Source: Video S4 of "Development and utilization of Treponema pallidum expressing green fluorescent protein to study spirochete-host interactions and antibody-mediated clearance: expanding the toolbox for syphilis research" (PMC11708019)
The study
The authors engineered the syphilis spirochete Treponema pallidum subsp. pallidum, Nichols strain, to carry a green fluorescent protein (GFP) gene together with a kanamycin-resistance gene in place of the tprA locus. They compare it with the wild-type parent in culture and in rabbits, and use it to study interactions with host cells and antibodies.

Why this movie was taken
It is part of the rabbit infection test. Culture-grown GFP+ spirochetes were injected into rabbit testes and harvested at peak orchitis (testis inflammation) into CMRL medium with 10% heat-inactivated normal rabbit serum. This is a single-panel epifluorescence view of the harvested material. Green is GFP made by the bacteria from a flaA1 promoter; no other stain is mentioned for this movie. A companion movie shows the wild-type strain. It is not stated whether the sample comes from the first or second rabbit passage. Frame interval, duration and scale are not given, and no clock or scale bar is visible; about half of the file's frames are duplicates.

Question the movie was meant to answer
What do GFP+ spirochetes recovered from rabbit testes look like, and what movement, if any, do they show?

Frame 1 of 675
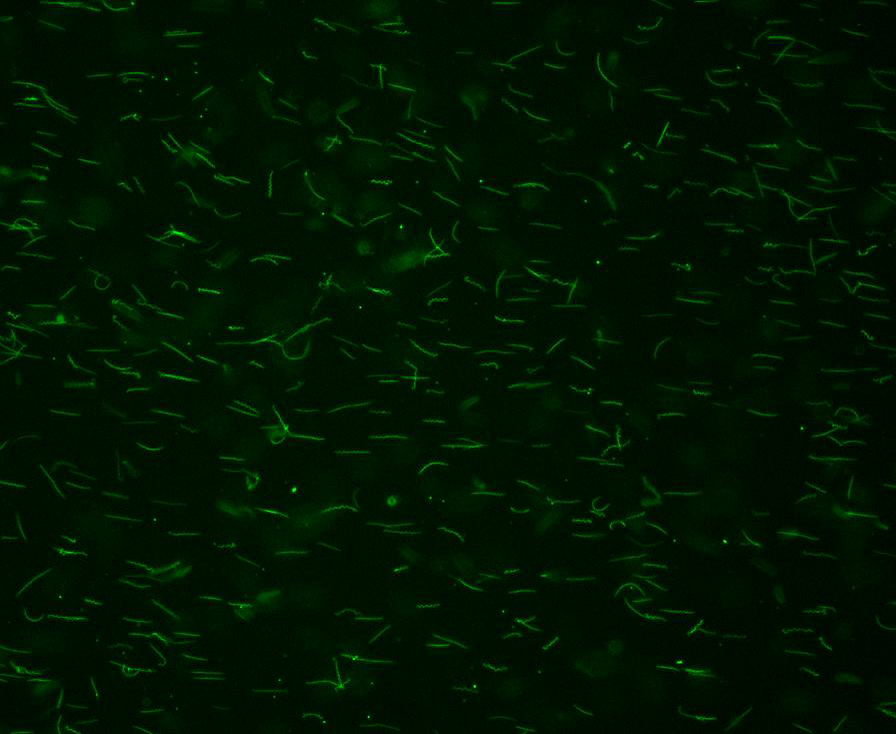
The rabbit testis has yielded a dense population of *Treponema pallidum* that express GFP from the flaA1 promoter, so the engineered strain made the reporter in, or at least after, growth in the host. GFP presumably fills the cytoplasmic cylinder and therefore reports cell shape and gene expression; GFP signal alone does not prove viability. Hundreds of slender cells are in focus, many with a regular fine wave along the body, while blurred ones lie at other depths in the fluid.

From other work, *T. pallidum* moves with periplasmic flagella, anchored near both poles and wound around the cell cylinder beneath the outer membrane. Their rotation turns and undulates the whole body, which is also flexible enough to bend. FlaA1 is a flagellar sheath protein, so its promoter is normally active in these cells.

Most cells are separate and fairly straight, but some curve, close into rings or meet in small star-like clusters, perhaps through pole contact or shared host debris. Many lie along a common axis, which suggests flow or settling during mounting rather than coordinated behaviour. Bright dots could be end-on cells, fragments or debris. The coming frames test whether bodies rotate and flex actively or merely drift; this single frame cannot tell.

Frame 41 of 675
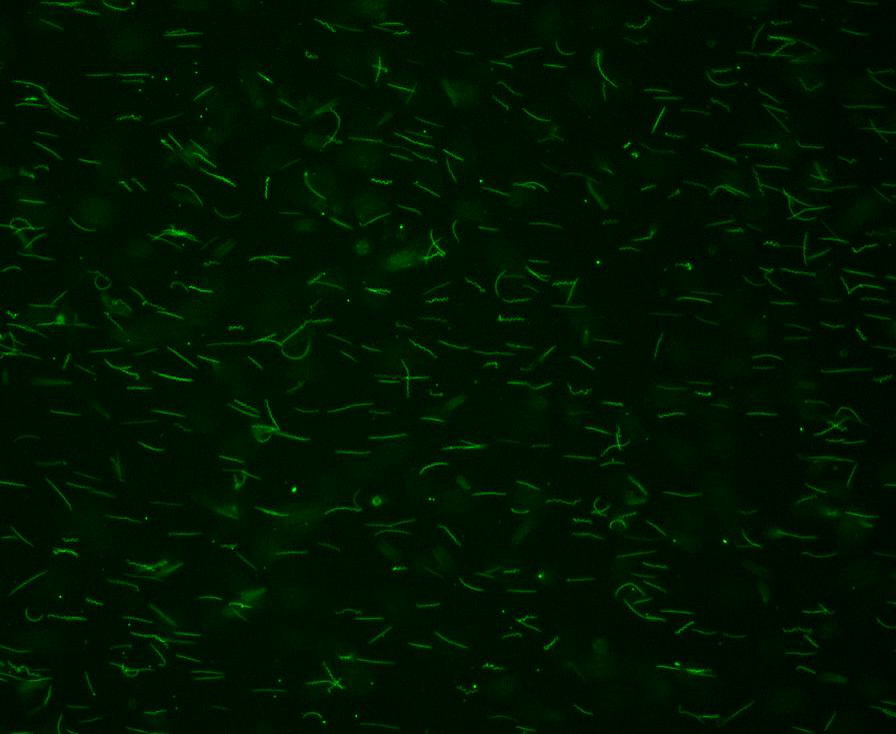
Most of the spirochetes hold their places but are not still: many wobble from side to side, while suspended cells drift past them. The bright dots fixed in the same plane stay steady, so the wobble belongs to the cells. Some repeat it rhythmically, each with its own period; one short wavy cell rocks about once every 34 frames. That is probably the whole body rolling or undulating as its periplasmic flagella turn, although thermal bending may add to the irregular trembling of others.

A small ring-shaped body, a star-like cluster and several blurred, deeper cells all shift by a similar small distance in the same direction, roughly along the axis most cells share. That fits slow fluid flow and supports the earlier idea that flow aligned the cells. The ring may be one coiled spirochete or an out-of-focus particle. The star cluster keeps its arms together as it drifts, so its cells are probably physically joined.

A few cells also change form, as a curved cell that turns and straightens does, through flagellar bending or tumbling through focus. No cell clearly travels under its own power yet.

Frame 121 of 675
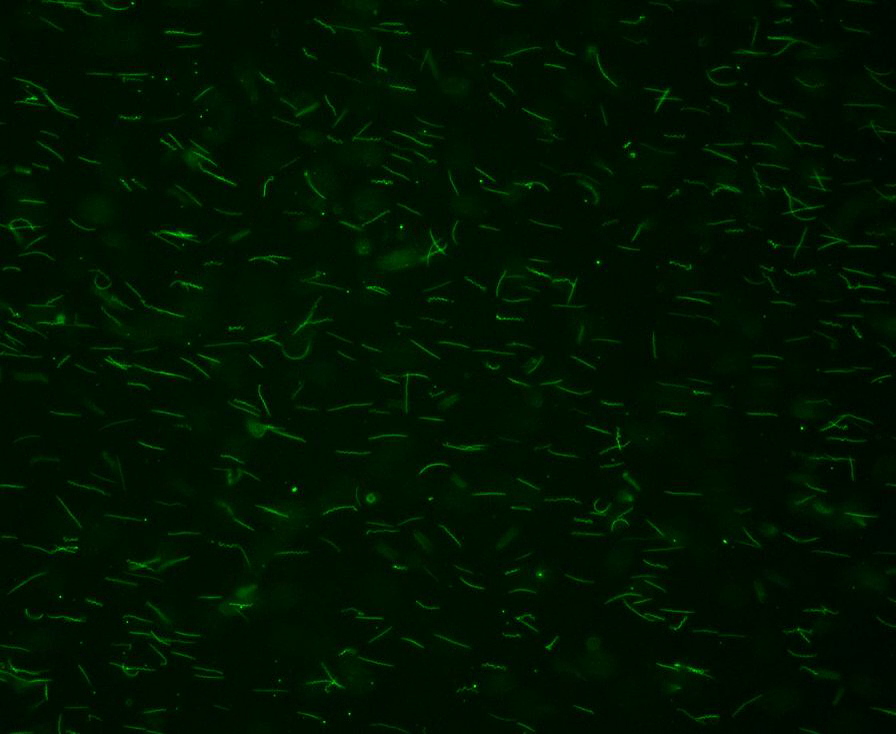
Individual spirochetes now slide lengthwise while their neighbours stay put, which is better evidence for active motility than the earlier drift. In one crossed pair, the upright cell slides by somewhat under half its body length, turning the cross into a T, and then slows. It moves across the common drift axis and the surrounding cells stay put, so bulk flow is an unlikely cause. Periplasmic flagella turning the body against the glass or the other cell probably drive it, with a pole perhaps catching at the junction.

A second cell starts late in the interval. It lay kinked beside a large loop; it straightens and begins to slip away from the loop, which stays where it was. Elsewhere an upright arm of a small cluster bends and re-bends with its base held, as flagellar torque on a tethered body probably would do. In other work, *T. pallidum* swims slowly, at about 2 µm/s (PMC7225975), so short advances are no surprise.

Suspended cells still come and go. Most settled cells stay in place but keep wobbling, some of them rhythmically, so many cells without net travel are probably motile too.

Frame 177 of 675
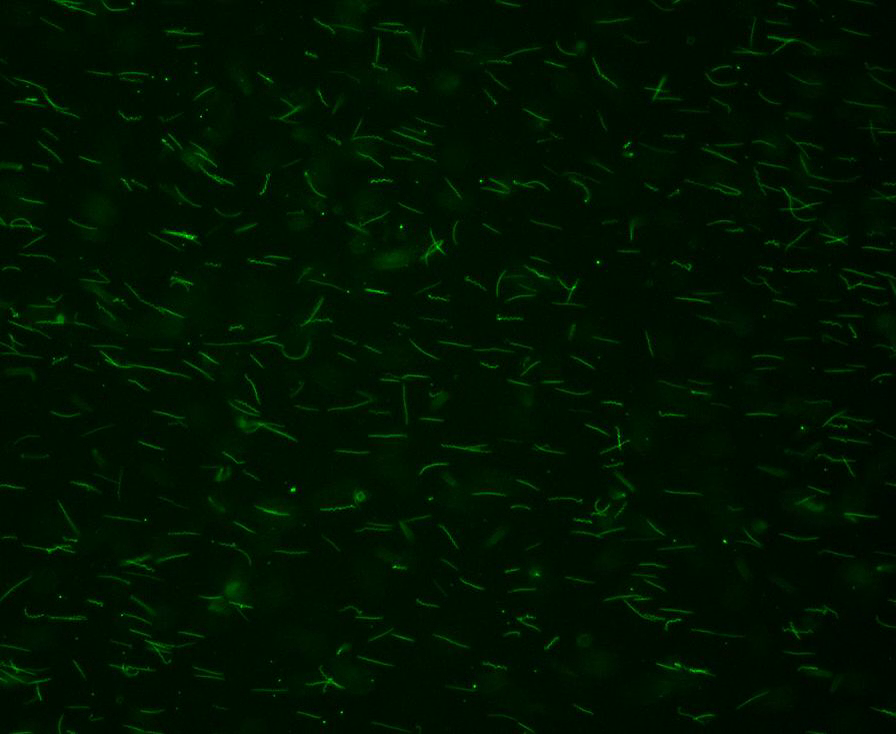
Two spirochetes are now sliding lengthwise past their contacts, in roughly opposite directions. The upright cell of the T has slipped on by roughly a quarter of its length and now barely meets, or has just cleared, the cell that formed the crossbar. My idea that its pole had caught there now looks weaker; any hold was brief. The crossbar stays put. The straightened cell beside the large loop moves the other way by about half its length, along a wavy neighbour that does not follow. Periplasmic flagella rotating each body against the glass remain the likeliest cause.

A joined pair elsewhere re-forms from a T into a Y, its arms hinging about a shared contact, as flagellar torque on a held body probably would do. Some cells, including one lying alone, exchange a visible fine wave for a nearly straight outline. In other work, *T. pallidum* can form a flat wave (PMC6020297), so a body rolling on its axis could show this, as could tilt or focus.

The blurred ring and deeper clusters keep drifting the same way, so flow persists. Most settled cells keep their places while still wobbling.

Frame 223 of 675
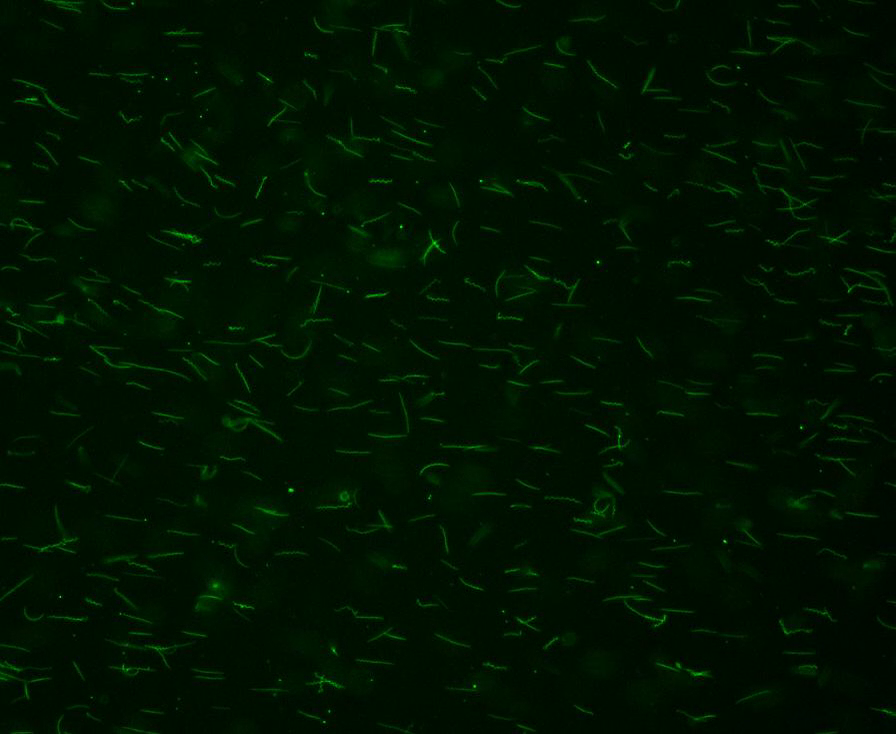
The spirochetes now give the clearest sign yet of self-propelled travel, though only over short distances. The upright cell of the former T keeps gliding lengthwise in the same direction. It has left its old crossbar by about a third of a body length, and its leading end has reached the next cell along, making an L. The move is gradual, and both horizontal neighbours stay put, so the cell needed no continued contact with its first partner.

Another upright cell, near a large hook-shaped cell, turns more upright and pulls away from its wavy partner in roughly the opposite direction. Opposed movements across the drift axis are hard to explain by one current, and fit periplasmic flagella rotating each body against the glass. A crossed pair elsewhere also slips into a V, probably by the same means.

The blurred ring and deeper clusters continue their slow drift, while most settled cells remain in place, so GFP-bearing cells still differ greatly in visible motility.

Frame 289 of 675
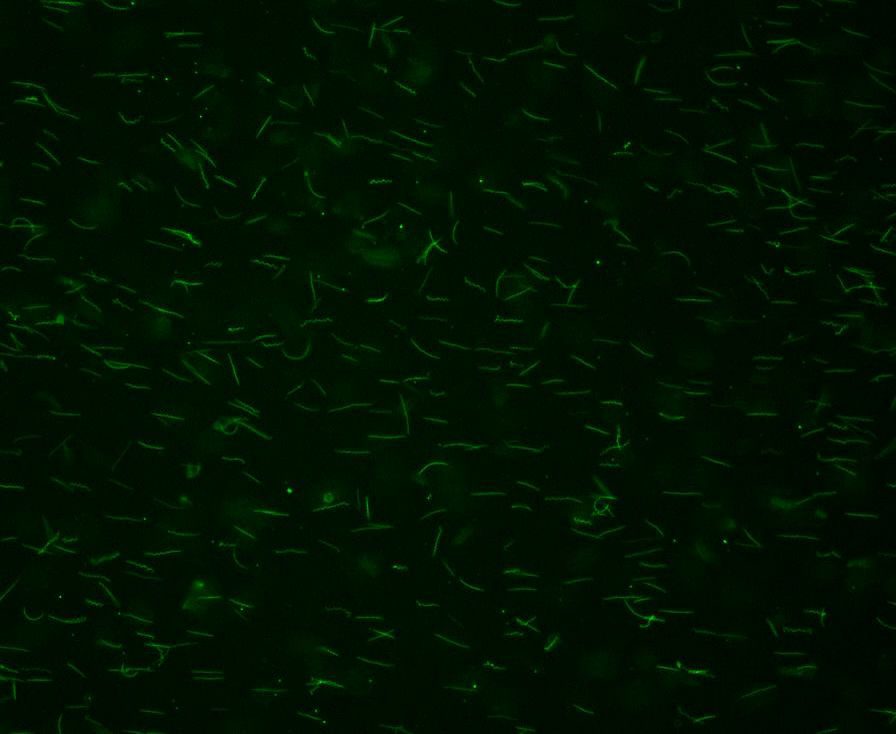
One travelling spirochete has stalled while the other keeps going. The upright cell that left its old crossbar still forms the same L with the next cell. Its pole may have snagged on that neighbour or the glass, or its two sets of polar flagella may no longer be working together; the frames cannot say which.

The upright cell near the hook-shaped one pulls on by about another half body length at a nearly steady pace and leaves its wavy partner well behind. It moves across the flow that carries the ring, so it is probably driven by its own periplasmic flagella. Elsewhere, a lone cell swings until its tilt reverses, with one end nearly fixed, as flagellar torque on a cell held at one pole would probably do.

Other pairs come apart in ways that need no swimming. One tilted cell turns upright while sliding past its stationary partner about as far and in the same direction as the drifting ring, so flow probably carries it. An apparently very long body also resolves into separate cells, suggesting overlapping spirochetes rather than one elongated cell. Most settled cells stay put.

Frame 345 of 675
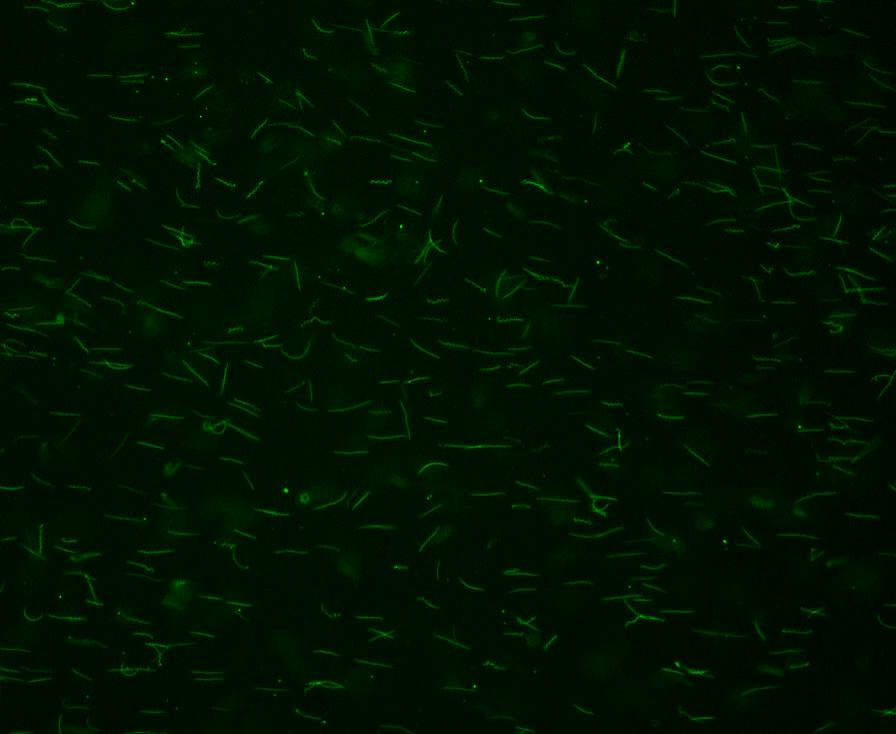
Flagellar torque is probably reshaping one spirochete while still carrying another. One lone cell, beside a slanted neighbour that stays put, quickly hooks at its upper end, holds that bend, then straightens and leans over until its tilt is reversed. The hooked end moves little while the other end swings, as expected if that pole is loosely held. Bending followed by straightening is hard to get from steady flow alone, though tilt out of focus could add to the apparent curve.

The upright cell that left its wavy partner keeps travelling across the flow, by about another third of its length, and now also drifts sideways with the current; it is probably free of any firm hold. The cell in the L stays stalled for most of the interval and only begins to edge past its neighbour at the end.

Other changes are less telling: two close, nearly upright cells beside the drifting ring lean over together and end up parallel, which shear in the fluid or mutual contact could produce. A star-like cluster near the field's edge also rearranges into fewer visible arms as its cells hinge or tilt. The ring keeps drifting with the flow, and most settled cells keep their places.

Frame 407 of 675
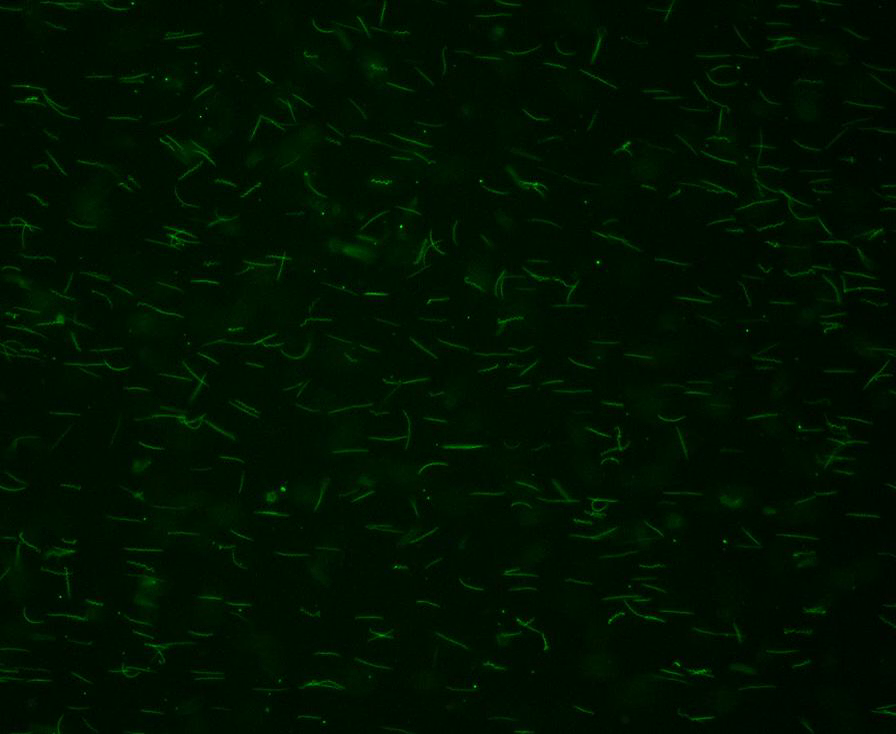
The stalled spirochete in the L has moved again, supporting intermittent propulsion by its periplasmic flagella. By the end of the interval it has slid further lengthwise, by roughly a quarter of its body, and bowed, while its neighbour stays put. The slide continues in its earlier direction, across the drift. The bow could mean that part of the cell is held while the rest pushes, though flow pressing on a held cell could also bend it. The other upright traveller advances about a third of its length the opposite way and reaches a settled pair, so its run has now continued through several intervals without an obvious pause.

Most larger rearrangements are probably passive. The ring passes a stationary bright dot, and the cell that had hooked and straightened is carried the same way, though less far, until it crosses its fixed slanted neighbour. It probably lies in slower fluid near the glass. A joined pair drifts together while hinging from a hook into a T.

Another drifting cell unrolls from a tight loop into a shallow arc, showing how flexible the body is; elastic recoil, flagellar torque or rotation out of plane could each explain it.

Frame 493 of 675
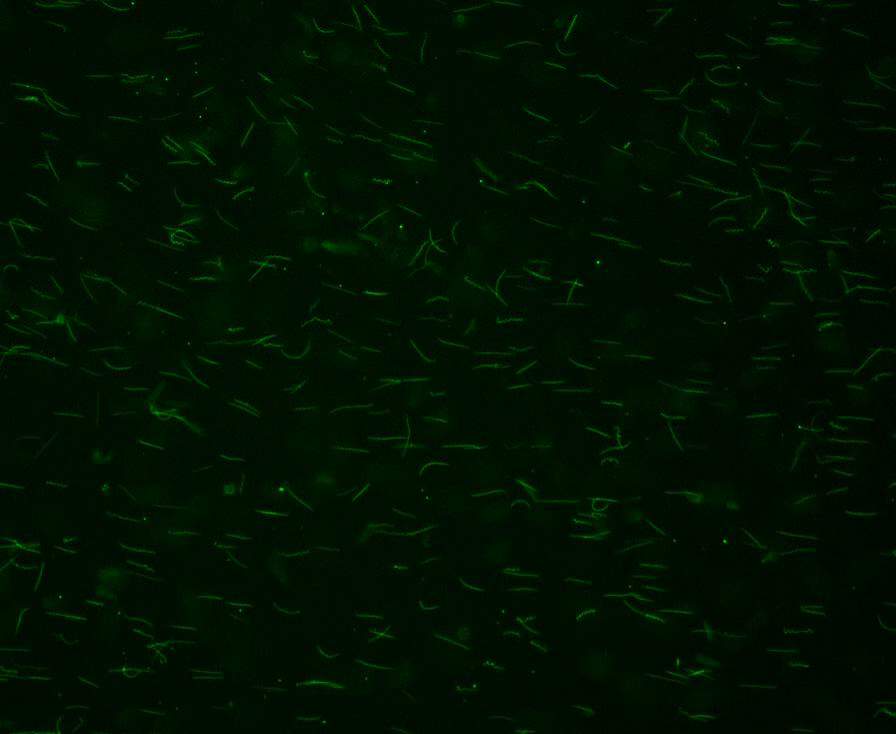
Flow now accounts for most of the large changes, and it carries some spirochetes as joined groups rather than singly. The ring moves about one body length beyond the stationary bright dot. A branched cluster moves the same way at nearly that pace, keeping its angled arms and small arc together, as expected if its cells are stuck to one another or to shared host material. The blurred upright cell that crossed its slanted neighbour slides on with the cluster while the slanted cell stays put, so the crossing was an overlap at different depths, not attachment.

Another suspended cell swings steadily through upright to the opposite tilt as it drifts up to the dot, where one pole comes to rest beside it. Shear in the fluid could turn a rod this way, although flagellar torque may contribute. In a settled bundle elsewhere, a loop becomes clearer, through active bending or a curved cell drifting in.

The two travellers slow. The cell of the former L slides on by only about a sixth of its length and then halts. The other's long run ends where it met the settled pair, and it leans over there instead of advancing. Most settled cells stay in place but still wobble.

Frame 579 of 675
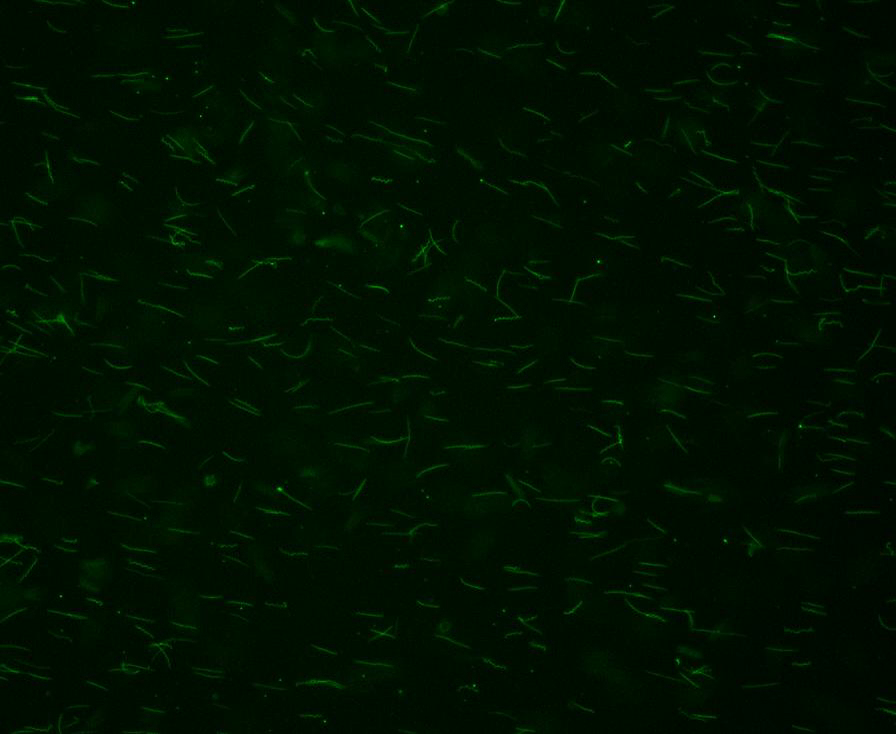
The spirochetes are changing shape and contacts more than they travel. Near the field's centre, a crossed pair opens early in the interval into an angular chain: the curved cell stays above, while the lower arm now reaches down to a neighbouring wavy cell. The new shape then persists, so this is a lasting rearrangement rather than flicker. Periplasmic flagella turning bodies that are held at a contact probably drive it, though flow pulling on a loosely held arm could do the same.

An S-shaped cell straightens upright until it meets its slanted neighbour, which stays put. That fits active flexing, but a coiled body rolling could look similar. The slanted cell that drifted up to the bright dot now stays there by one pole throughout, while the ring drifts on, so that pole is probably held.

Other suspended cells keep drifting the same way. One upright cell leaves the crossing it made with a settled cell and now bridges two cells in a step, an overlap that needs no attachment. A blurred branched cluster drifts slowly and resolves into looped bodies, probably as it nears focus. No cell makes a long run in this interval; most settled cells keep their places and go on wobbling.

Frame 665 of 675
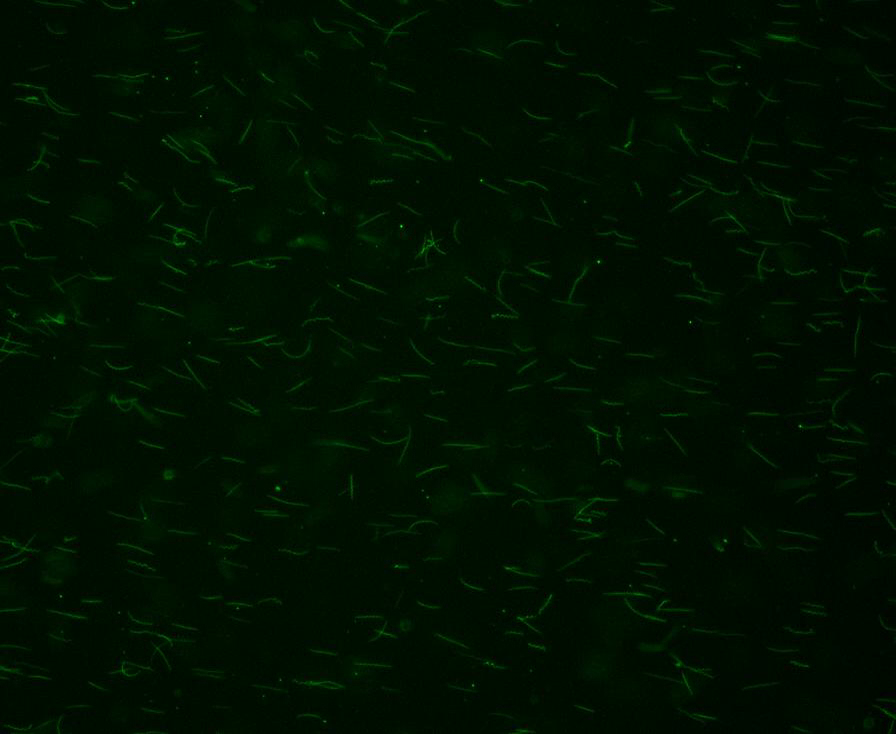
The spirochetes keep rearranging in place, with only short advances. A slanted cell whose pole met a bright, stationary dot comes free midway and swings flatter, while its far end stays nearly put. A weak polar contact probably gave way; flagellar torque or the current could have pulled it off. The upright cell of the former L slides on again by about a sixth of its length in its old direction, so its motor is probably still working after the pause.

In the step near the centre, the upper cell swings steeply upward until the pair makes one bent line. The loop in the settled bundle is gone by mid-interval, leaving a zigzag; its cell may have uncurled or drifted out of focus.

The looped cluster and the ring, now a round, blurred body, still drift together. A slanted cell near the dot turns upright while shifting much less than they do, so it is probably loosely held near the glass, turned by shear or by its flagella. Overall, testis-grown cells keep detectable GFP and a flexible shape. Most settled cells stay put yet wobble more than the fixed dots, and some do so rhythmically, so activity is probably commoner than net travel; flow explains most displacement.

